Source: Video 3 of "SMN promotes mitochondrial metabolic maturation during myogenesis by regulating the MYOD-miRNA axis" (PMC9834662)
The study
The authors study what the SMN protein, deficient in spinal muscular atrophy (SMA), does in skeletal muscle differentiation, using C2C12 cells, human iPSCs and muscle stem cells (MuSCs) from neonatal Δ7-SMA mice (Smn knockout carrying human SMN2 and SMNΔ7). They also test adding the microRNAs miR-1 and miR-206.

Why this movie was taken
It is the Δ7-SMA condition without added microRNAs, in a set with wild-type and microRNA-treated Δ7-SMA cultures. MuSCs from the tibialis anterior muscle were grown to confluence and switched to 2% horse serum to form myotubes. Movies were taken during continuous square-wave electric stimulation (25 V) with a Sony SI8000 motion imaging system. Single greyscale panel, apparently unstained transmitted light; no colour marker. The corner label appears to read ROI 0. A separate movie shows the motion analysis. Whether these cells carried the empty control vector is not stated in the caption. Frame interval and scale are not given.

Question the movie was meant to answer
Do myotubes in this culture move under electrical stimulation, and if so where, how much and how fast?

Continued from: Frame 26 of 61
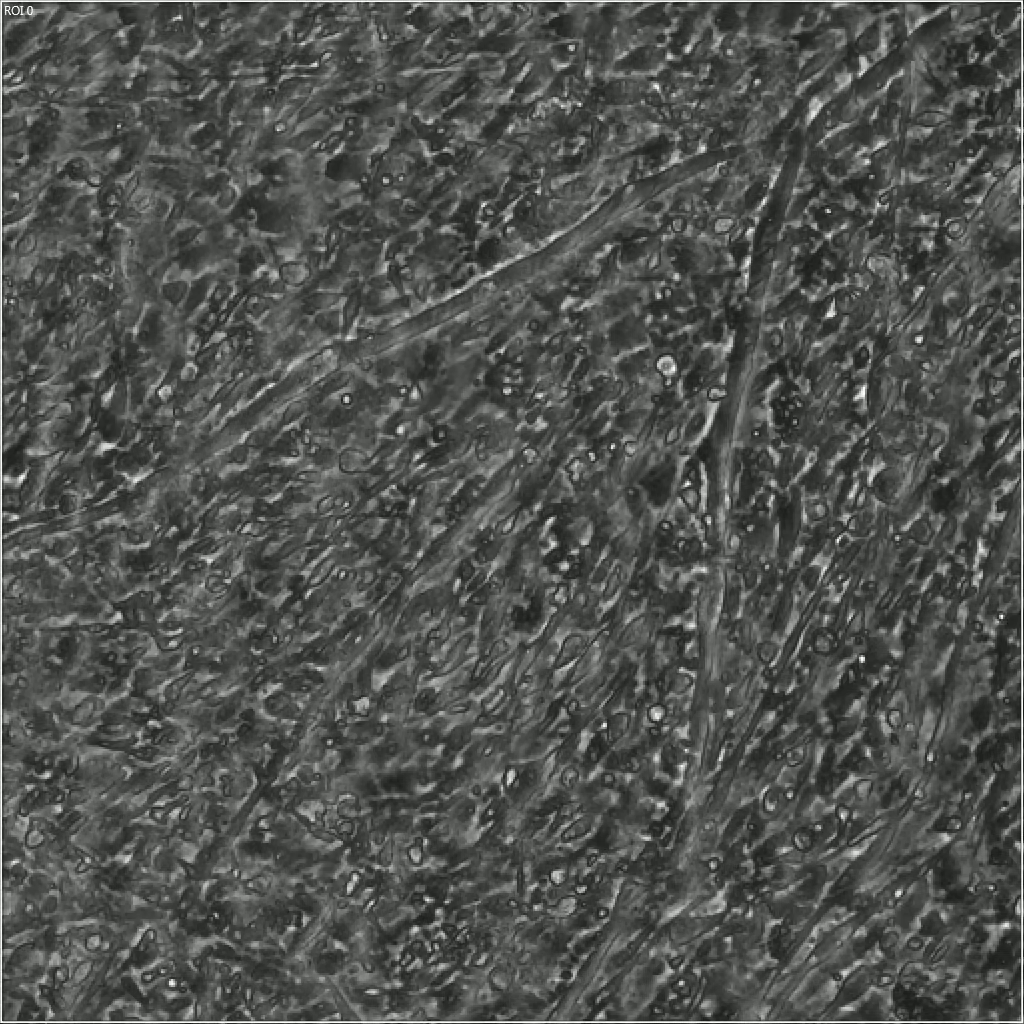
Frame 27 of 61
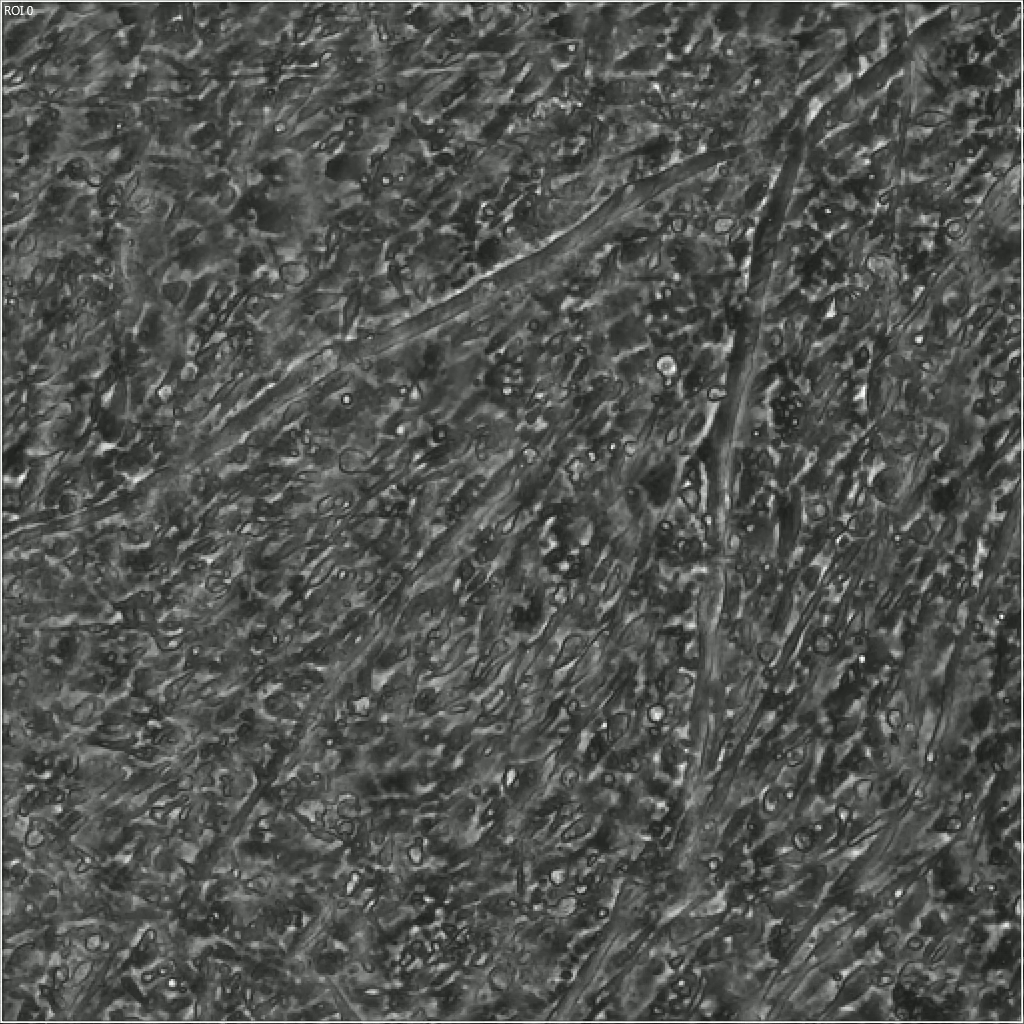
The far stretch of the shallower tube is still relaxing from frame 26 to frame 27, while its middle stretch is already back at rest. The steeper tube scarcely moves, and its narrow stretch midway holds its place.

The narrowing is a useful check on uneven contraction, because if one side had better assembled sarcomeres it could shorten by stretching the weaker side. During the twitch just ended the tube moved a little beside the narrowing, but sideways, so there is no clear sign of one side stretching the other. One step of relaxation adds nothing on whether low SMN impairs excitation, calcium release or force.

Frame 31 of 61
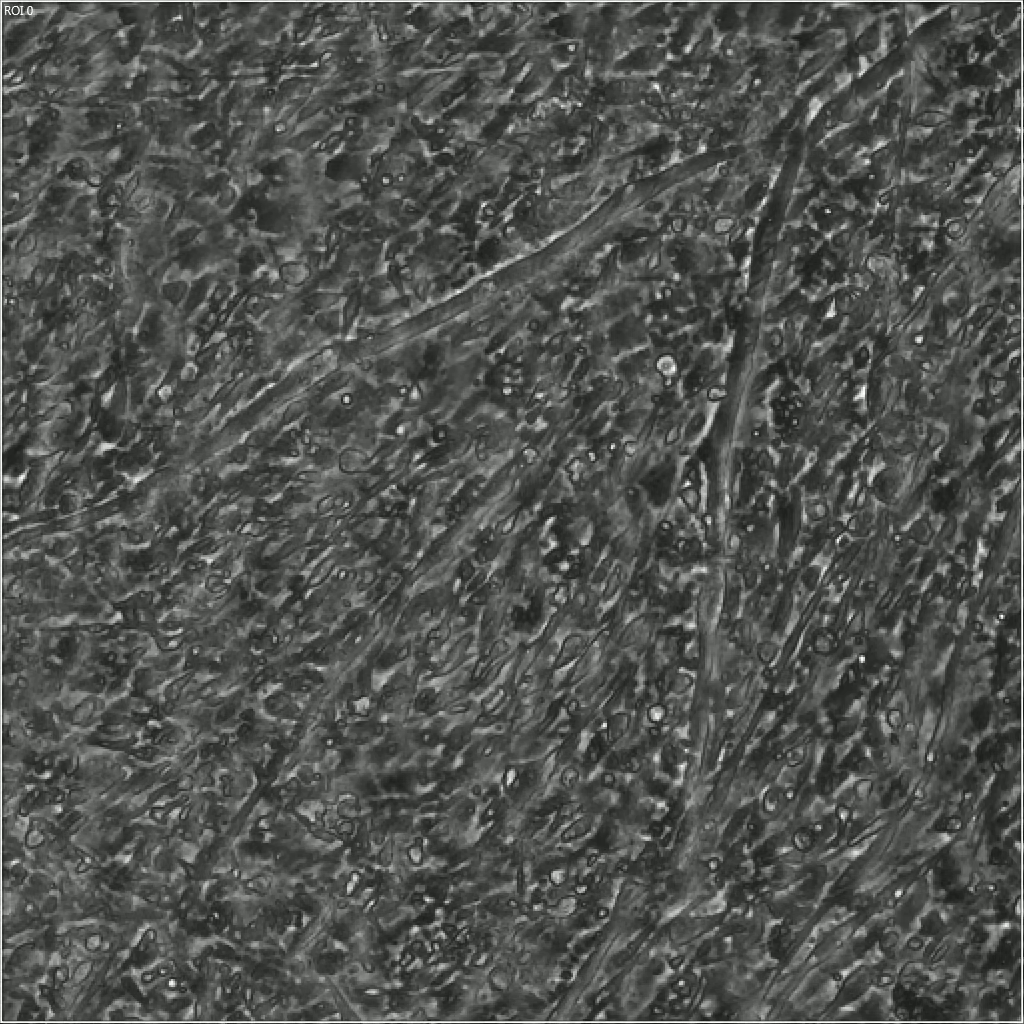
The second contraction ends between frames 27 and 31, about halfway through the movie. The far stretch of the shallower tube returns close to its resting position, and the top of the steeper tube and a slender cell lying near it complete the same slow return.

In other work, a long muscle cell lying along an applied field is generally depolarised more easily than one lying across it. The shallower and steeper tubes run at clearly different angles, and both moved in this cycle, so the field is probably strong enough to excite tubes of either orientation, unless one was merely pulled by the other at their converging end. The slender cell may have been pulled passively or may itself be a thin myotube. Complete relaxation means SERCA and passive elasticity restore rest within the cycle, whatever limits the size of the contraction.

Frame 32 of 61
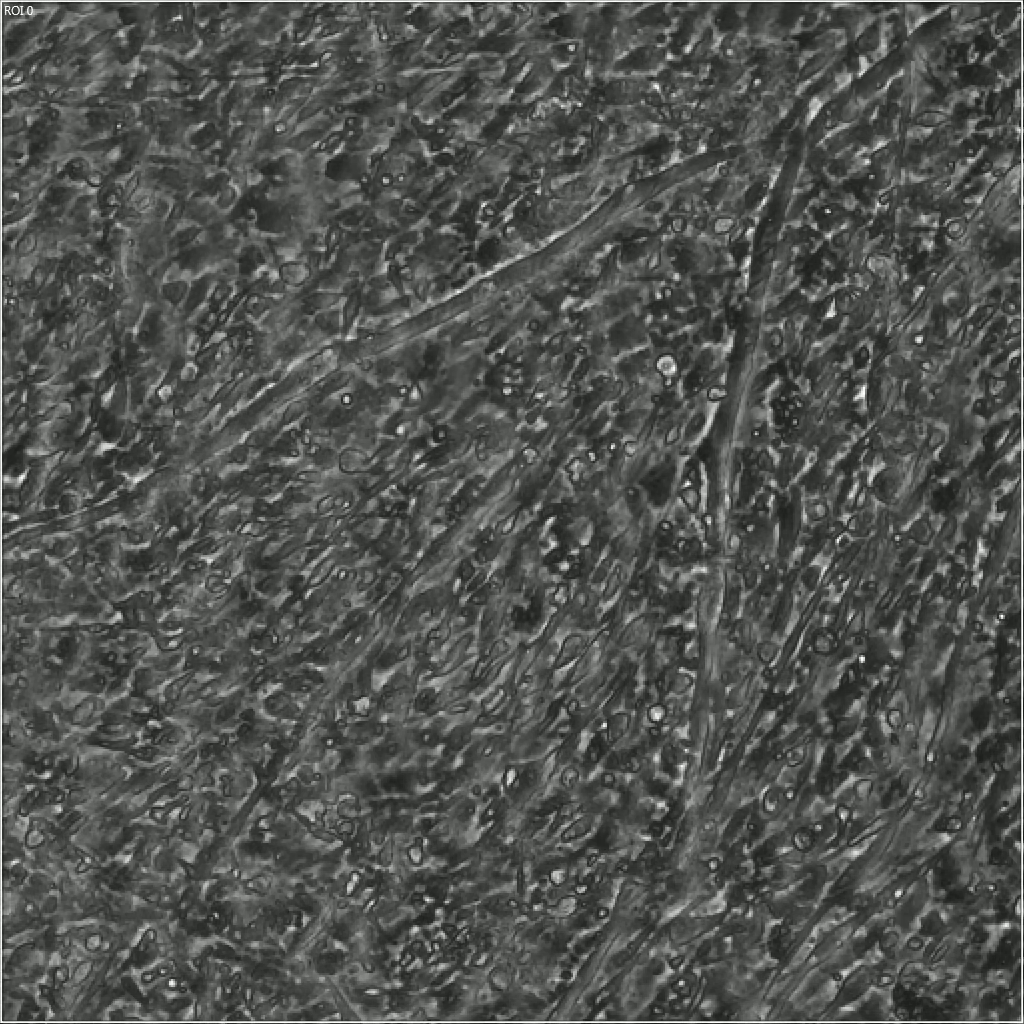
The myotubes are at rest from frame 31 to frame 32, between contractions. The shallower tube, the fainter one lying between the two converging tubes and the flank of the steeper tube all keep their edges and internal streaks in place, and the rounded bodies around them are not displaced.

The cells show no sign of acute injury after two contractions: no tube balloons, blebs or clumps into a hypercontracted knot. In other muscle preparations, excessive field strength can permeabilise the membrane and flood the cytosol with calcium, producing such changes. Their absence, together with full relaxation, makes gross electrical damage an unlikely reason for the small movements. A still step at this phase is simply rest and says nothing new about low SMN.

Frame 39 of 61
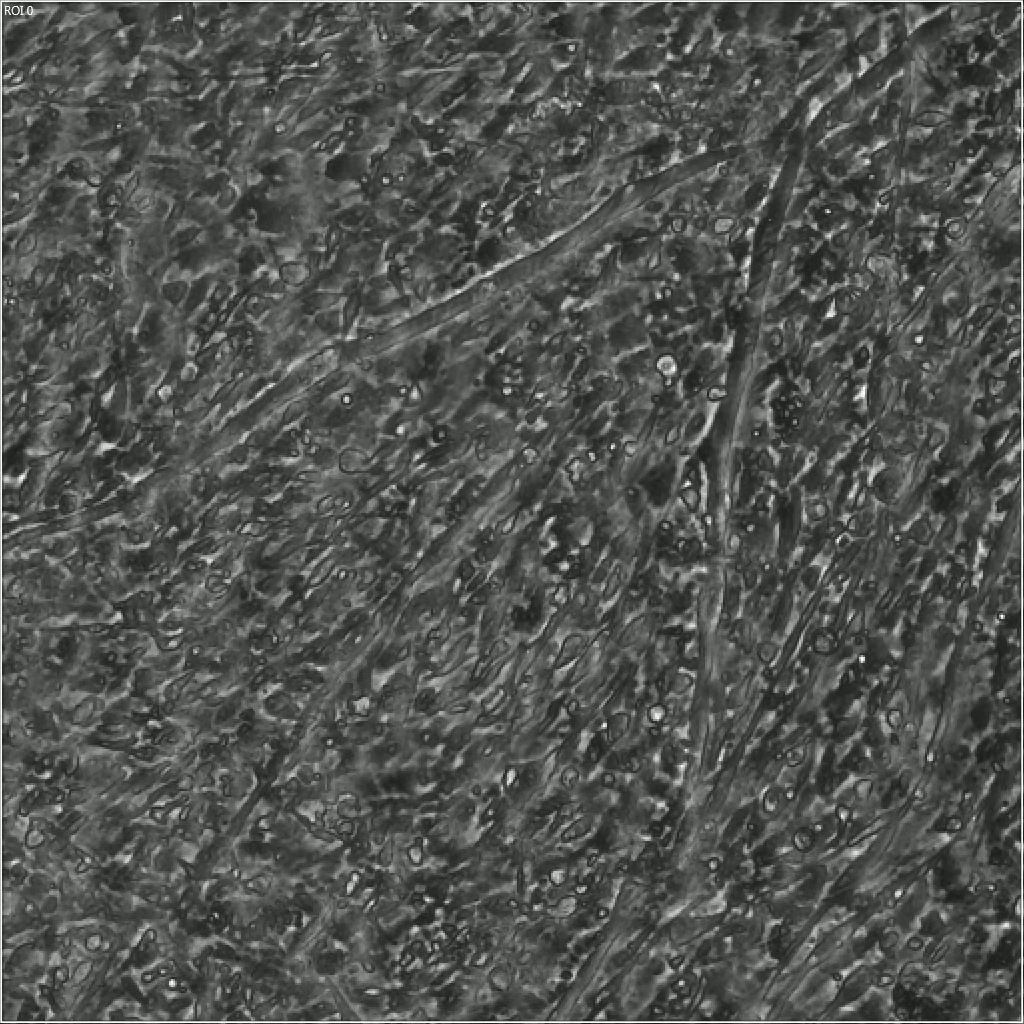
The myotubes contract a third time between frames 32 and 39. The top of the steeper tube and the upper stretch of the shallower one shift at about frames 34 to 36, and the middle and far stretches of the shallower tube jump by frame 37, by no more than a few per cent of the tube's width. By frame 39 the middle stretch is already recoiling while the far stretch is still displaced.

The contractions recur about 16 frames apart at the same places. Such regularity in several tubes makes pacing a much better explanation than spontaneous twitching. The same stretches respond each time and others do not, including the slender, faint tube below the shallower one, which keeps its edges and its dark bend. So the local pattern is a stable property of these cells, probably where sarcomeres are best assembled or attachments loosest. Without a wild-type counterpart, this does not link the weakness to low SMN.

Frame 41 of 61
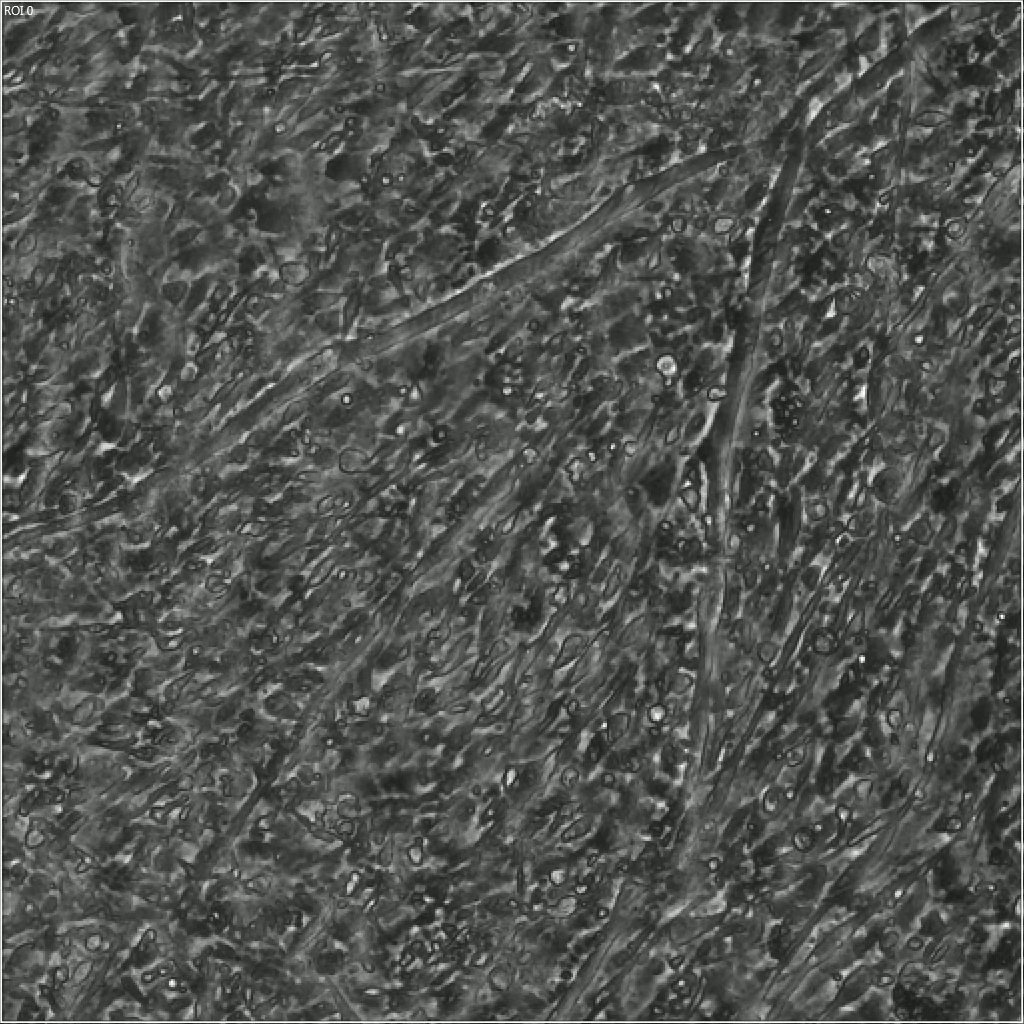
The myotubes relax from frame 39 to frame 41. The middle stretch of the shallower tube returns to rest, the far stretch gives back about a third of its excursion, and the steeper tube beside its narrow stretch moves back, while the slender tubes toward its lower end show little movement.

The steeper tube's lower end is a useful place to ask whether tension is simply being restrained. If the tube ends there in a soft bed of cells rather than a rigid anchor, a strong contraction should draw the end upward. No such pull is clear, so the force reaching this end is small or the end is well anchored. Relaxation again follows the same order as before, the middle of the shallower tube leading and its far stretch lagging.

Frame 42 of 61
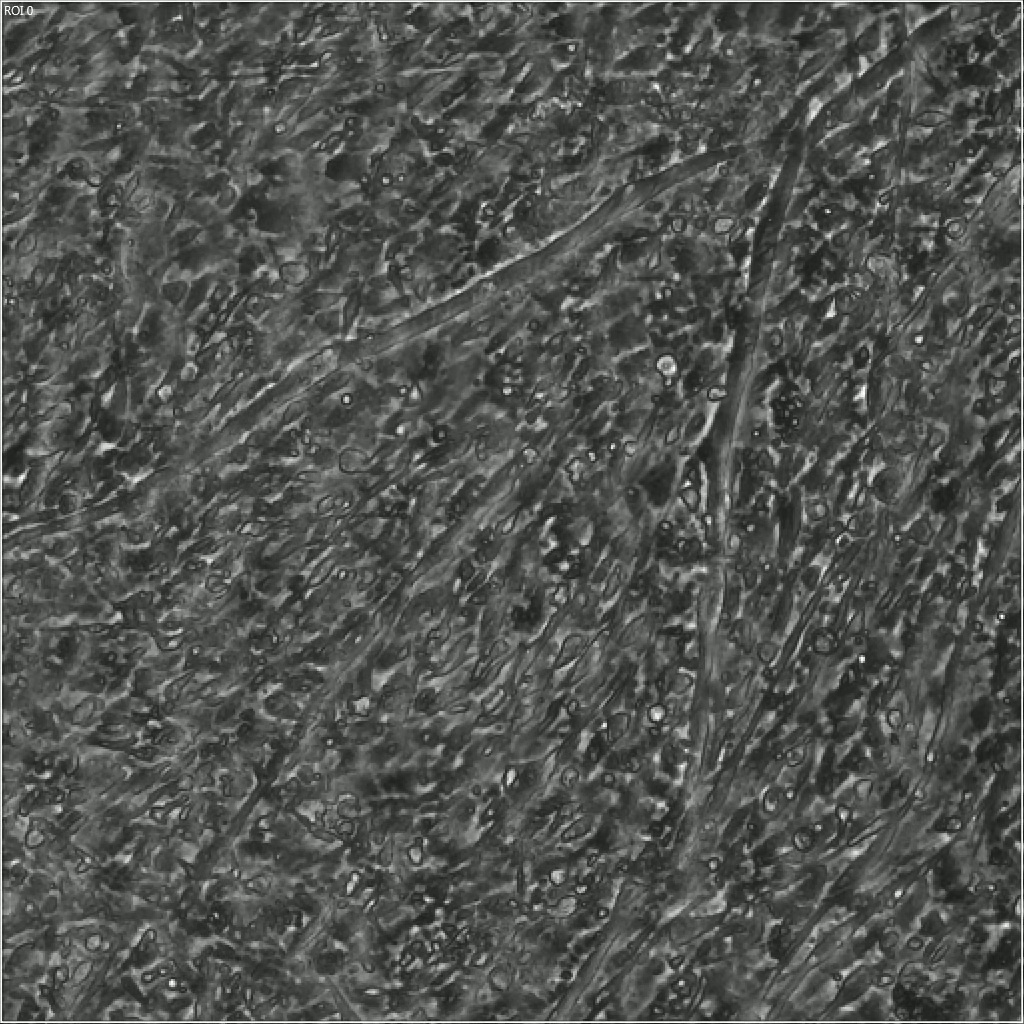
Relaxation continues from frame 41 to frame 42. The far stretch of the shallower tube and the top of the steeper tube each shift slightly back toward rest, while the middle stretch of the shallower tube, already recovered, stays in place. The slender tubes beside the steeper tube's lower half keep their positions.

Each step of this return is very small, so the cells move at the limit of what can be seen. A few poorly aligned sarcomeres could probably pull a tube by no more than this. The tubes are best described as contracting weakly and locally, rather than as unable to contract, and the weakness still cannot be assigned to low SMN.

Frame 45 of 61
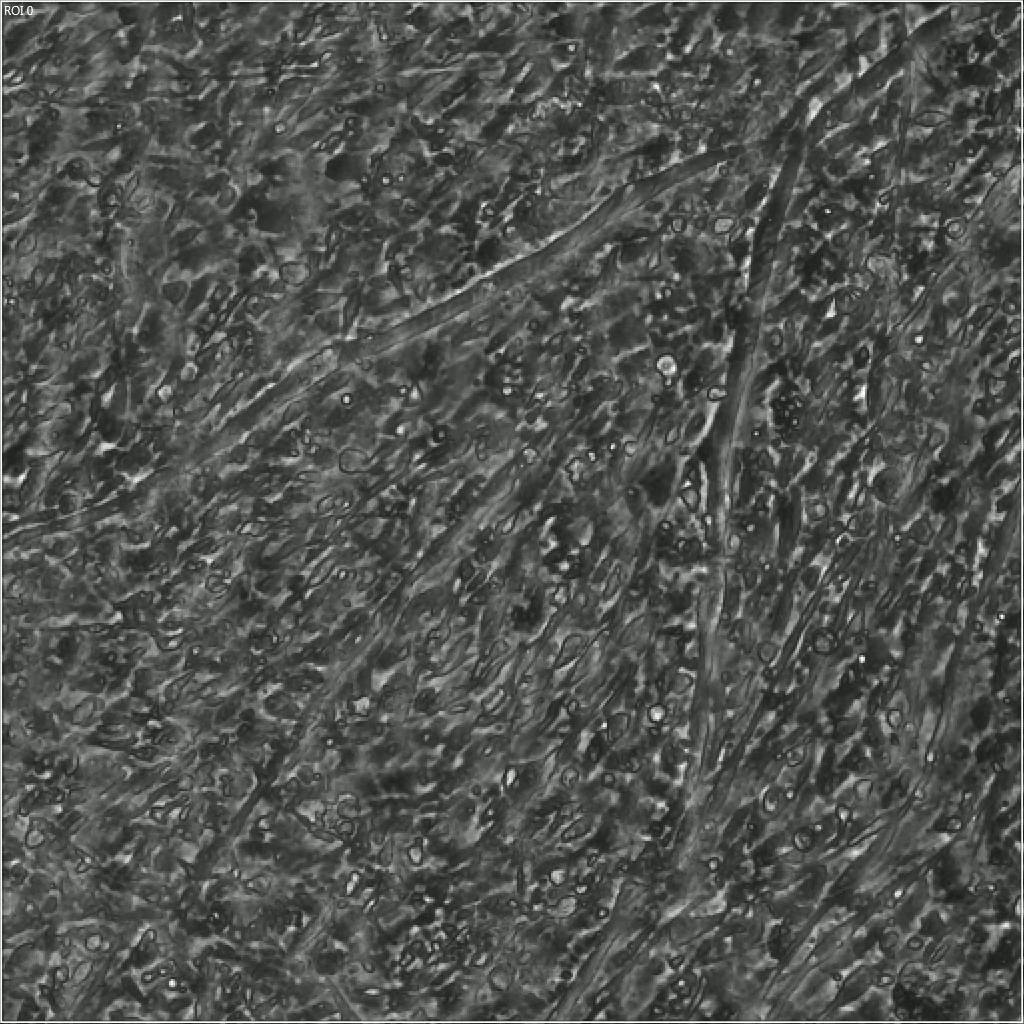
The shallower tube's far stretch nears rest between frames 42 and 45, and the top of the steeper tube eases back with it. The lower half of the steeper tube, the slender tubes beside it and the broad, streaked cells toward its lower end change little.

This unstained view reports only the mechanical end of the chain. The weak excursions could come from a small calcium release acting on good sarcomeres, from a full release acting on few aligned sarcomeres, or from restraint by the layer. All three would look alike, so separating them would need a calcium indicator or sarcomere staining. In SMA model mice, directly stimulated neonatal tibialis anterior muscle gave 47% less twitch force than control muscle, with delayed maturation of ryanodine receptors (PMC3852932), so either end of the chain is plausible here.

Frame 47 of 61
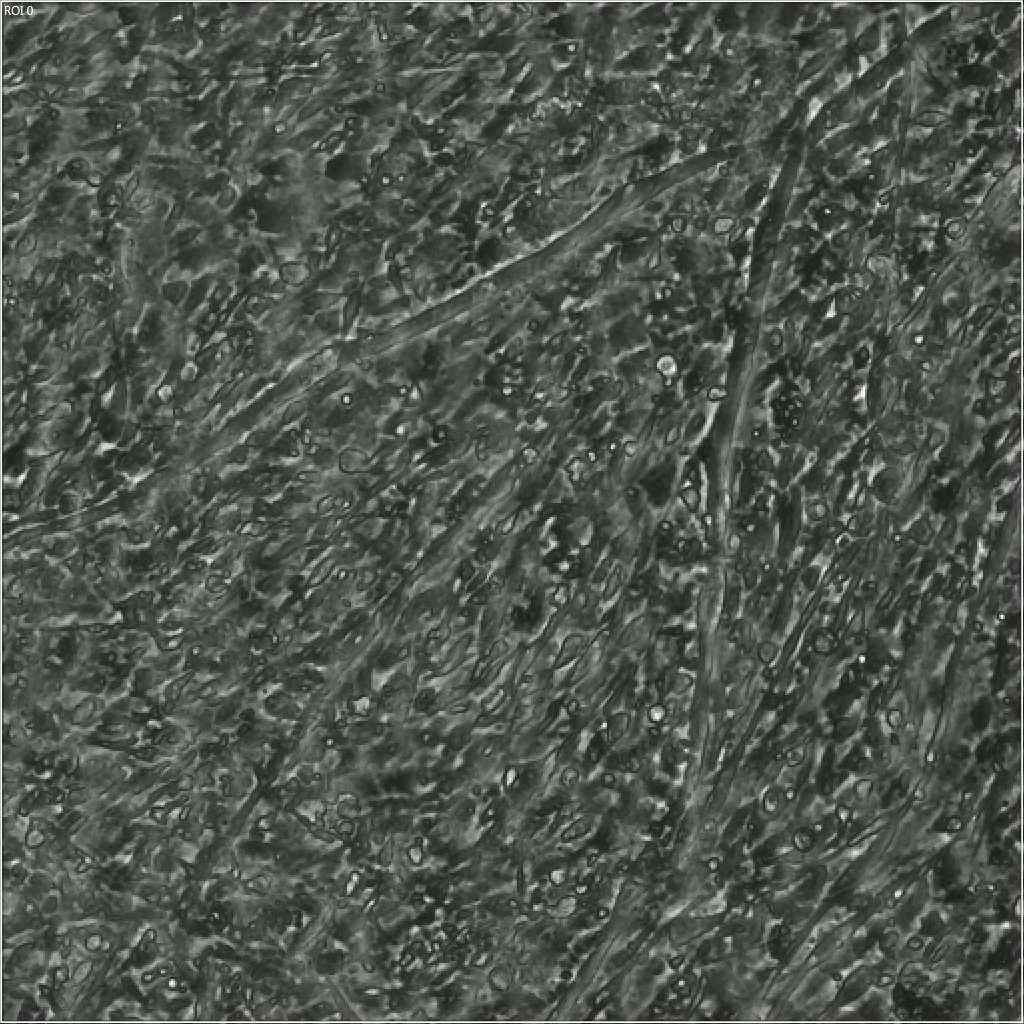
The myotubes settle into rest from frame 45 to frame 47. The far stretch of the shallower tube makes only the last small part of its return, and the slender tube below it keeps its edges, its dark bend and its tapering end among the mononucleated cells.

Fatigue is one explanation not yet considered. Muscle cells paced for long periods can lose force as phosphate accumulates and calcium release falls, and cells with weak mitochondria tire sooner. In other work, miR-1 supports mitochondrial translation during muscle differentiation, so energy supply is a plausible weak point here. But the far stretch has moved by a similar amount in each of the three contractions so far, so there is no run-down within this recording. Fatigue that set in before it remains possible, because when pacing began is not given. It is a guess, and these two steps do not tie the weakness to low SMN.

